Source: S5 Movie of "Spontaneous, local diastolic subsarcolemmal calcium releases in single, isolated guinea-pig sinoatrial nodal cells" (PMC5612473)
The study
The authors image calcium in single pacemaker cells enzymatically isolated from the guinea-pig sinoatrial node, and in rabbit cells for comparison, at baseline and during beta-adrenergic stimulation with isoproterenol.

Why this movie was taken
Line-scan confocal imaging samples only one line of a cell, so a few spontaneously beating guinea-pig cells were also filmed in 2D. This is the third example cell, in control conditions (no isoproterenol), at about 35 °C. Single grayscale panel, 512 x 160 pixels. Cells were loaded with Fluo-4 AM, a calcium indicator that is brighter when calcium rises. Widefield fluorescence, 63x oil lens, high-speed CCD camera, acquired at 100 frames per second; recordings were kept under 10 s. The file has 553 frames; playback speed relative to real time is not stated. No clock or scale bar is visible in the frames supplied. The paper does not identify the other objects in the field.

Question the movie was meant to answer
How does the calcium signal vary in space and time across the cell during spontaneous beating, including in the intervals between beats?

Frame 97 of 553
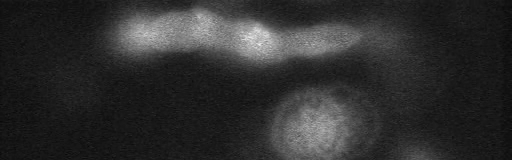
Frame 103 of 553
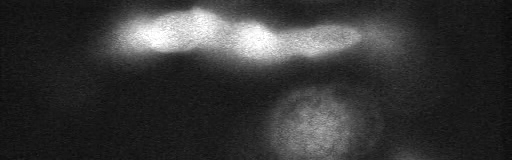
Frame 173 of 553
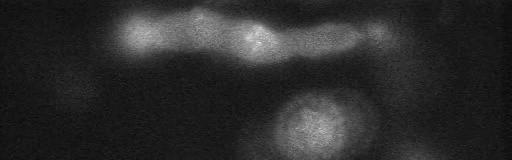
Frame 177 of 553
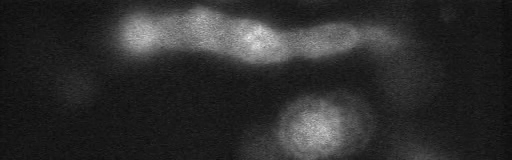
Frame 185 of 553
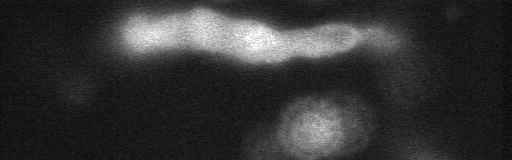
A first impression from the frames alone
Slow, spatially uneven late-diastolic calcium ramp that runs continuously into each later beat. Seen: before all six later beats Fluo-4 turns upward while no upstroke has occurred, reaching about 10-25% above diastole, then accelerates into a cell-wide jump. The compact neighbour is level or dimming in most cycles, so light and focus do not explain it; only the third beat is clearly confounded by focus. Inference: either many unresolved ryanodine receptor releases merge, or calcium already enters through low-threshold channels as the membrane depolarizes. Background: the ramp is a direct answer to what happens between beats, and it is more consistent than the discrete spots.

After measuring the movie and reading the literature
Calcium creeps up before each pacemaker beat
In one filmed heart pacemaker cell, calcium rises gradually for about a tenth of a second before all six later beats, unevenly and in patches that differ from beat to beat, which matches a signal already described as many small internal calcium releases added together.

What cannot be settled comes first. The paper has no voltage recording, ryanodine or channel block, so the cause of the rise is inferred. The one test of cause available in the pixels, local unevenness, favours local releases only weakly in this movie.

The rise itself is clear. A pacemaker cell must creep from one beat to the threshold of the next, and in this cell calcium creeps too. Before 6 of 6 later beats the cell-mean signal turns upward 100-150 ms ahead of the jump, reaching 6-12% above its low point six frames before and 12-17% four frames before. A frame is about 10 ms, judged from a sister movie and its published plot.

In 4 of 6 beats the microscope cannot explain it: the neighbouring round cell dims slightly, background is flat and the cell moves at most 0.15 pixel. Frames are not blended. The other two beats, 100 and 180, coincide with focus changes, one more than the reader said.

The regional claim needs trimming. The thick end rises less but is blurred. The mid-cell patch only seems to: relative to its own beat it rises as much as elsewhere.

The reader's test was that merged releases raise local variance. Unevenness doubles during the ramp. But at the same brightness during the decay after a beat, it is nearly as large; the ramp exceeds it by only 5-28%. What supports releases better is that almost all the unevenness changes place between the four clean beats, in coherent patches, with visible hot spots before two of them. In the same cell under isoproterenol, and in S3, the ramp is 1.4-2.1 times as uneven as the decay, and kymographs show patches merging. Against this, even the least active areas rise, which could be out-of-focus light, diffusion or channel entry. I put merged releases as main contributor at 0.7.

A rise is present in 3 of 4 other movies opened, and in 3 of 3 cells in control solution, though short and weak in S1. S4, a vacuolated, moving cell, jumps from a nearly flat line.

The source paper reports local releases that merge into the beat and plots pre-beat bumps, but does not plot this cell or name the ramp. The nearest paper opened, from rabbit, names it late diastolic calcium elevation and attributes it to the ensemble of local releases; the guinea-pig software paper plots the growing ensemble. The observation is sound and already known; only this cell's numbers are new.

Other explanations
1. Smooth entry through T-type or Cav1.3 channels during depolarization. For: cell-wide floor; variance little above matched decay in S5. Against: beat-varying, coherent patches; in S1 the 5th-percentile tile is still at -1.6% and the mean only 1.7% of beat amplitude at -6..-4. As sole or main cause 0.15; as trigger or minority part 0.4 (may coexist with the main reading). Untested.
2. Slow foot of the upstroke itself. Likely for the last 1-2 frames (inference); too short for 100-150 ms. 0.08.
3. Focus or movement. For: neighbour changes before 100 and 180. Against: neighbour, background and registration steady in the 4 clean beats. 0.04 for those four.
4. Camera lag or video blending. Against: near-independent noise; S4 goes from flat to jump within 1-2 frames in the same format. 0.03.

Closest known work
Nearest: PMC3695077 (opened by passages), rabbit cells, 2D camera. Same: the LCR ensemble turns the decay of the whole-cell transient into a rise, the late diastolic Ca2+ elevation (LDCaE), with voltage in some cells. Differs: species; no voltage here.
PMC5500000 (opened): 2D camera, 8 rabbit and 8 guinea-pig cells; growing, merging releases with ensemble and whole-cell signals plotted for guinea pig. Differs: method paper, no ramp statistics.
PMC4313601 (opened by passages): rabbit cells, late diastolic calcium rise measured as a slope; no spatial map.
PMC4373508 (opened by passages): review; guinea-pig cells often lacked detectable sparks, and T-type channels are discussed as spark triggers (Huser 2000); the rival view.
PMC4322845 and PMC8945042: titles and openings only.
Left as new: only the numbers for this one guinea-pig cell.

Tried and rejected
Rejected: focus drift and motion for 4 of 6 beats, not for 100 and 180; blending; saturation, near the peaks only; a fixed regional pattern; mid-patch rising less, which vanishes when divided by its own beat.
Went against the reading: the matched-decay control, added on recheck, shows that the doubled variance of a check is mostly matched by decay in S5; in S1 the patches are partly fixed in place (pattern correlation 0.48) and no ramp frame reached the matched brightness, so the test is not available there; S6 patterns also repeat somewhat (0.22).
Limits: the decay control is imperfect, because decay may itself contain early releases and regional differences. S4 cell-mean nadir rules misfire on some beats, so its absence rests on aligned tiles from 5 beats in a moving cell. A kymograph attempt failed on a script error and was redone. Searches did not return the original T-type and Cav1.3 papers.

